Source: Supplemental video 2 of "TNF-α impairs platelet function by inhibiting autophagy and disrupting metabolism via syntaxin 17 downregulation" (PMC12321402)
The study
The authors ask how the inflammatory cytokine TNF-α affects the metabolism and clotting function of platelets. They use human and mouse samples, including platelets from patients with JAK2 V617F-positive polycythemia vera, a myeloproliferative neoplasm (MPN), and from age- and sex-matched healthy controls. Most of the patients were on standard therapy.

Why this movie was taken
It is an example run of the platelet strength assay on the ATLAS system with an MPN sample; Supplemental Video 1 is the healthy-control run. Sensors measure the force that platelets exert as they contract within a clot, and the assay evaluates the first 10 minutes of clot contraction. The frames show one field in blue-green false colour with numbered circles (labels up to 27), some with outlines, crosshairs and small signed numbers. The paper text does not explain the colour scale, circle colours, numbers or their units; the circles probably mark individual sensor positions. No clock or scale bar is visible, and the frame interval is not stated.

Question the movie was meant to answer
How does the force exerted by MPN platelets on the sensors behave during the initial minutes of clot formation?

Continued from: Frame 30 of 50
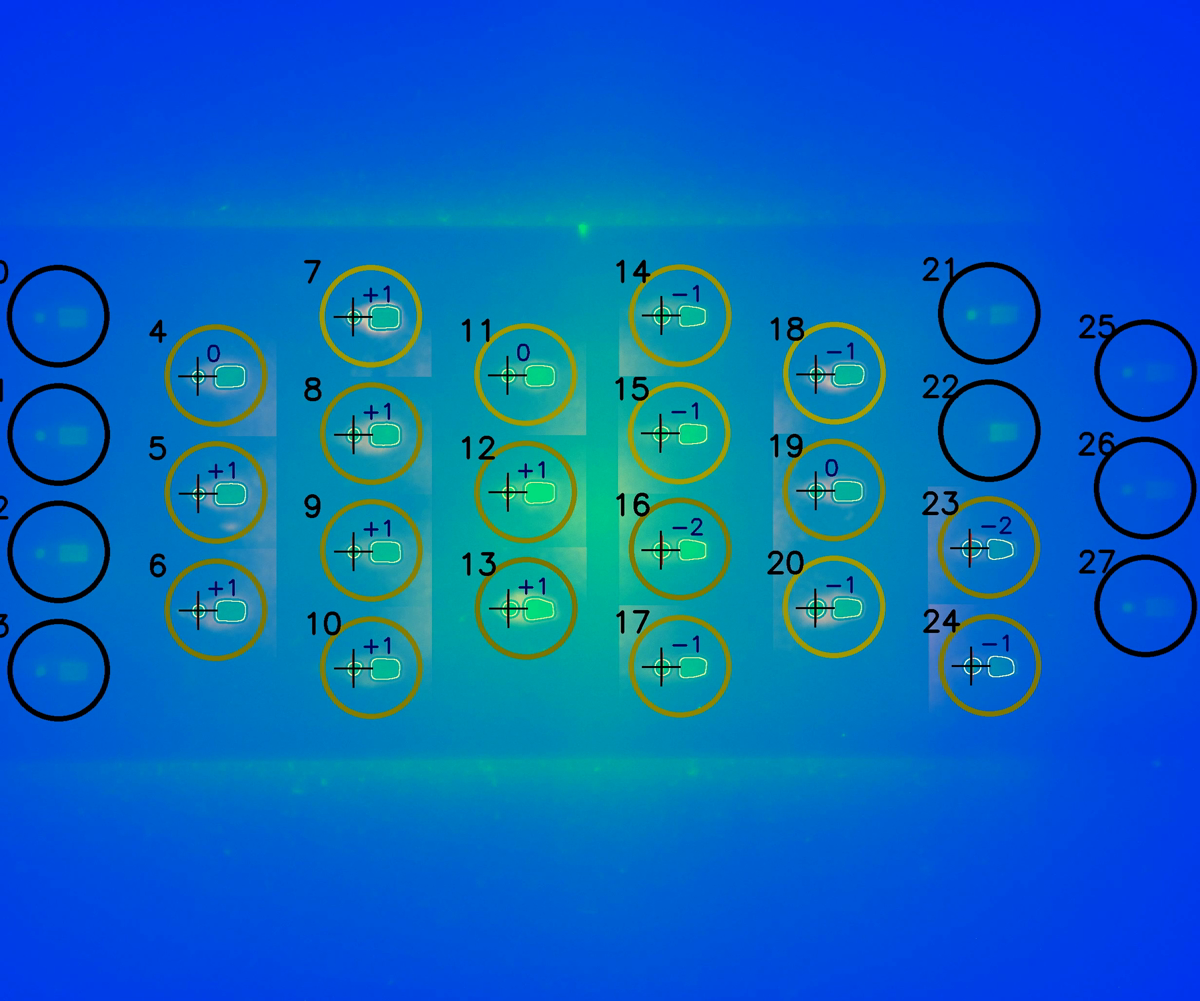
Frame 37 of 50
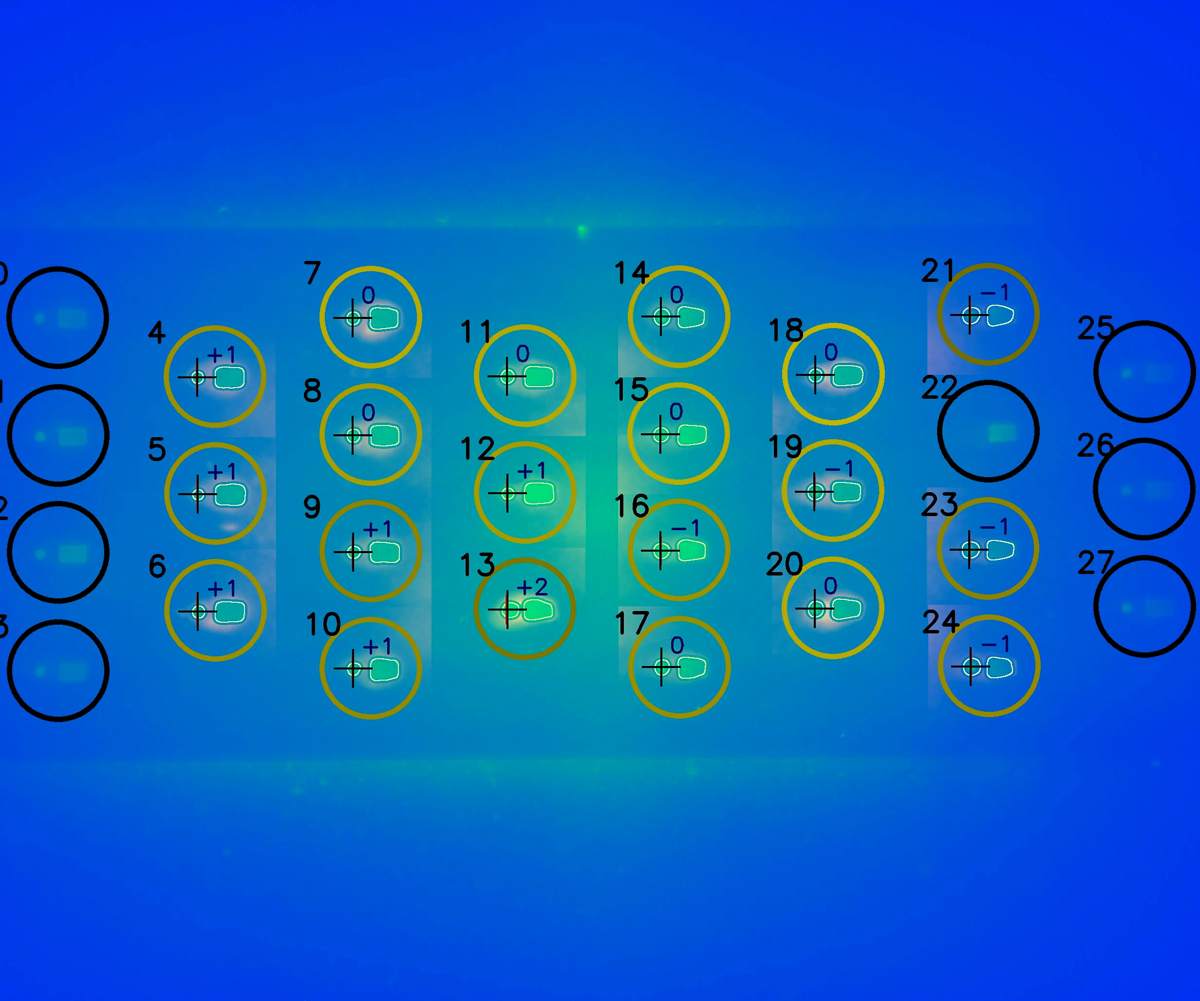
The MPN platelets still exert no convincing pull, although sensor 13 is now the best candidate for an early contraction. It steps from +1 to +2 at the start of the interval, slips back to +1 in frame 34 and then returns to +2, while the narrow space beside its post brightens. A small aggregate linking post to block could hold that low tension, but a one-unit rise that lapses once could also be a tracking shift.

Sensors 14 to 18 each end one unit higher, but only at 0 or −1, with 15 rising in the last two frames. Sensors 7 and 8, where the patches are strong, instead fall from +1 to 0. Platelets strengthening their grip across the field should push readings the same way, so this mixed drift fits baseline noise better.

The patches at 7 and 18 brighten in mid-interval and then ease back, so platelets may be collecting there without consolidating into a tensioned clot. Sensor 21 is tracked more often, at −1, adding another flat site.

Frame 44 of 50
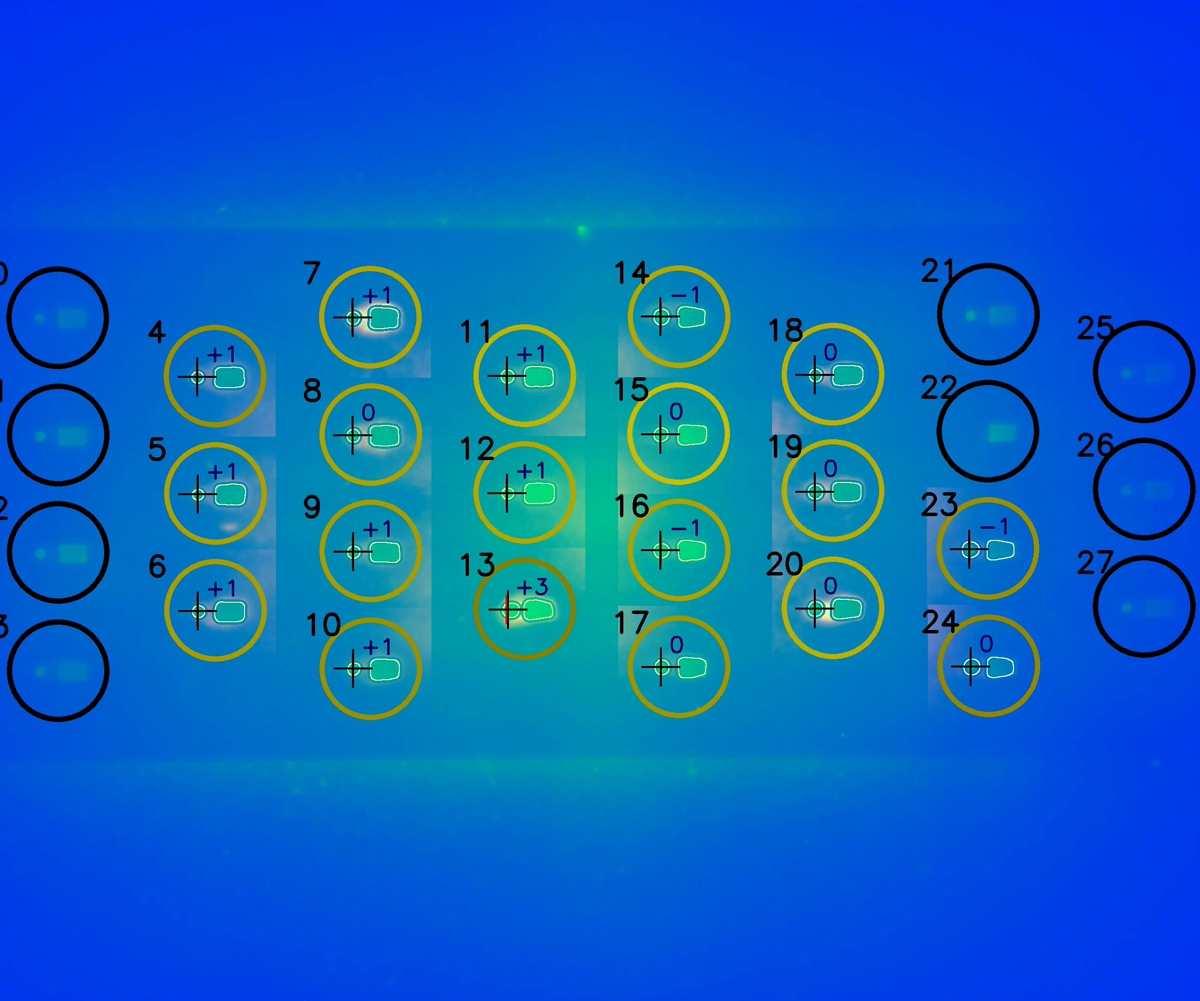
The platelets at sensor 13 are probably now pulling, giving the first sustained force signal in this sample. The reading steps from +2 to +3 at frame 38 and holds, two units above its +1 baseline, and the tracked post outline sits slightly off its crosshair toward the block. That direction fits an aggregate bridging the gap and transmitting myosin tension. The rise then stalls: either its platelets reach balance with the post's stiffness, or too few new ones join. A bright aggregate blurring the post's edge could also mislead the tracker.

Elsewhere the suspected aggregates diverge. The patch at 7 brightens and the one at 20 stays bright, yet 7 reads +1 apart from one dip to 0 and 20 stays at 0, so accumulation alone does not bring clear force. The patch at 18 loses about half its brightness and those at 4, 6 and 19 also weaken, so platelets there may be detaching from clots they never tensioned.

The remaining sensors settle rather than climb: 19 and 20 hold 0 throughout, 24 moves from −1 to 0, and 11 goes from 0 to +1 in the last two frames. A very weak shared pull could do this, but each step is no larger than the noise floor, so only sensor 13 shows clear contraction.

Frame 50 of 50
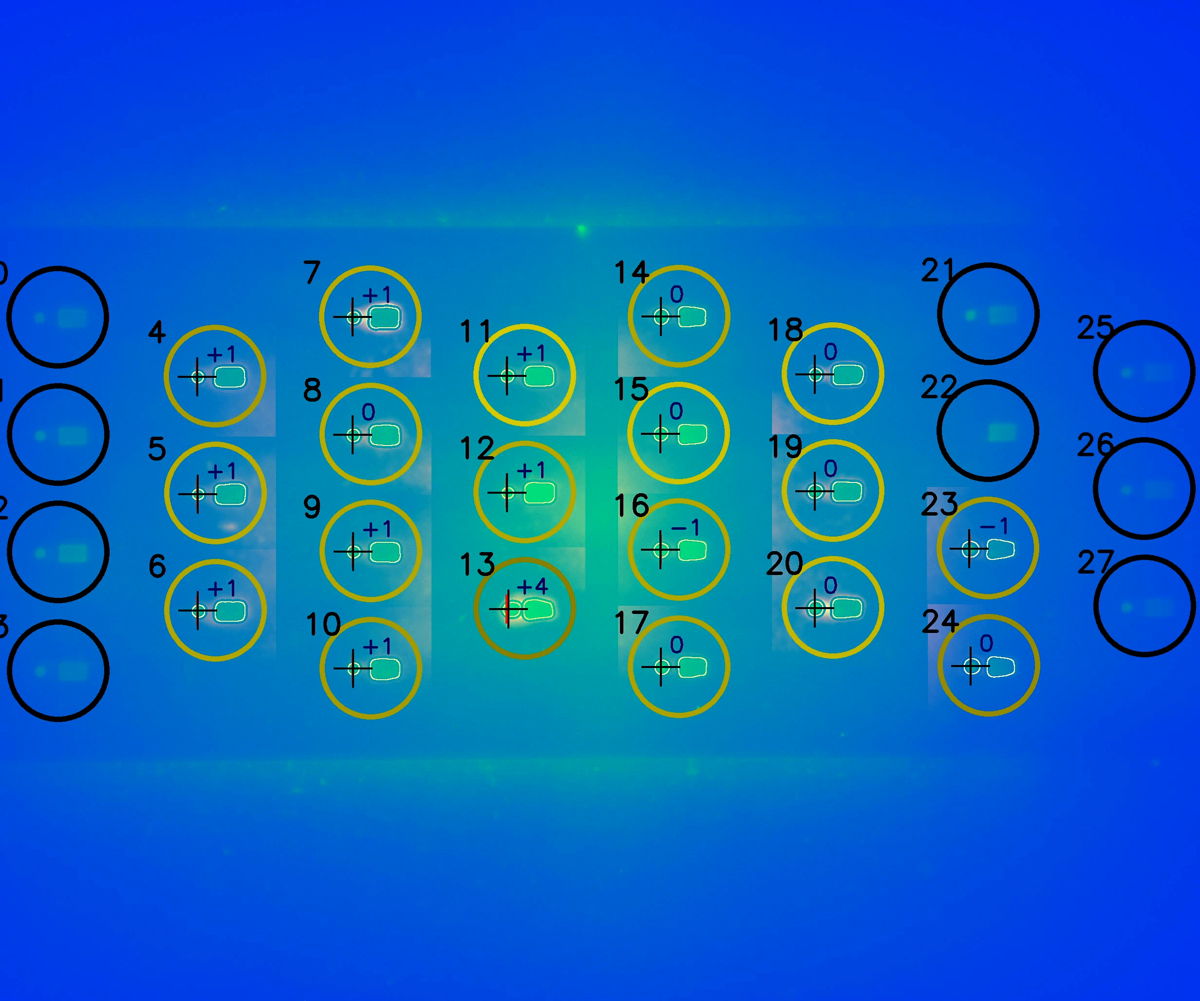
The platelets at sensor 13 are probably still pulling, while suspected aggregates elsewhere fade without having produced clear force. Sensor 13 holds +3 through five further frames and reaches +4 only in the last. The sustained rise is therefore two units, and the third is unconfirmed, though it hints at a slow climb rather than a full stall. Its patch also keeps its brightness, as a bridging, tensioned aggregate should, but platelets covering the post could still bias the tracker.

At other sensors the patches weaken: those at 7, 8 and 20 lose roughly a third to a half of their brightness and the one at 18 almost disappears. Loosely linked platelets washing off under flow would explain this, and an unanchored clot could not have bent a post; clearing of the fluid around them is an alternative. Readings barely respond: 7 stays at +1 and 20 at 0, 14 settles from −1 to 0, and brief steps at 17 and 18 reverse.

These MPN platelets thus show small, localized measurable force. In the healthy-control run, by contrast, the patches persist and all 20 sensors tracked at the last frame read +1 to +5. Poor adhesion, weak αIIbβ3 linkage, limited ATP for myosin or drug treatment could each contribute; this run cannot identify which.

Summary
In published sensors of this type, shear across a rigid block and flexible post coated with collagen and von Willebrand factor promotes platelet capture. Activated αIIbβ3 then links platelets into an aggregate, and ATP-fuelled myosin II bends the post toward the block (PMC6416331). Only frame numbers are available, as no clock or interval is given.

In frames 1–10, sensors 6, 19 and 20 gave readings within noise. At frame 11, contrast changed across the whole channel, as it did at the same frame in the healthy-control run, probably because blood arrived. From about frame 12, bright patches formed at many sensors, strongest at 7, 8 and 20, suggesting platelets collecting without measurable force, and readings stayed flat through frame 30. Sensor 13 touched +2 in frames 17–19 and 29, then departed from its +1 baseline: mostly +2 in frames 31–37, +3 from frame 38, and +4 in frame 50, with its post outline displaced toward the block. Platelets there were probably contracting. In the last ten frames or so the patches elsewhere faded while the one at 13 persisted. The other sensors ended between −1 and +1, so clear contraction was local.

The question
Force from these MPN platelets stays near baseline at almost every tracked sensor and rises slowly at one. Frames 23 and 37 show the flat majority; frames 37, 44 and 50 show the climb at sensor 13. The last step, to +4, rests on a single frame.

In the healthy-control run, most sensors begin to climb at about frames 30–36, and all 20 tracked in frame 50 read +1 to +5. From frame 30 to 50 control sensors gain about 2.3 units on average and MPN sensors about 0.6, or 0.5 without sensor 13. Sensor 13 starts at a similar frame to the control sensors, so the difference lies in how many sites pull, and how hard, more than in when pulling starts.

The movie therefore answers the question for this pair of runs, in the display's own units. The interval and absolute force remain unknown, and several sites were never tracked. One run of each kind cannot show that MPN platelets in general are weak, link the weakness to TNF-α or metabolism, or exclude drug effects.

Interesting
1. *Accumulation without force, then loss.* Patches form at many MPN sensors, yet readings stay within about one unit, and the patches fade near the end except at 13; control patches persist as force rises. Platelets may adhere but bridge the gap poorly or lack contractile power, leaving a loose clot that washes off. Confidence is moderate that the patches fade, low to moderate in this cause, because they are unlabelled and a change in the surrounding fluid could also dim them. Label platelets and activated αIIbβ3, image the gap, and compare myosin inhibition and ATP levels.

2. *One site pulls while similar sites do not.* Chance seeding of a well-anchored aggregate, or a few stronger platelets, could explain sensor 13; so could a tracker misled by platelets on the post. Confidence is moderate that the reading rose, lower that force caused it. Repeat runs, retrack manually, and add a myosin or αIIbβ3 blocker.

3. *A small shared rise.* Apart from sensor 13, most sensors average slightly higher in frames 38–49 than in frames 17–33, by up to about one unit (15, 23 and 24 most), while 8 falls. Weak contraction below the noise floor is possible, but so is drift, and field brightness also shifts at frames 34–35; confidence in a platelet cause is low. Average many runs against platelet-free blood. Normalise hematocrit and measure von Willebrand factor activity, which can be low in polycythemia vera (PMC6141413), to test platelet capture.

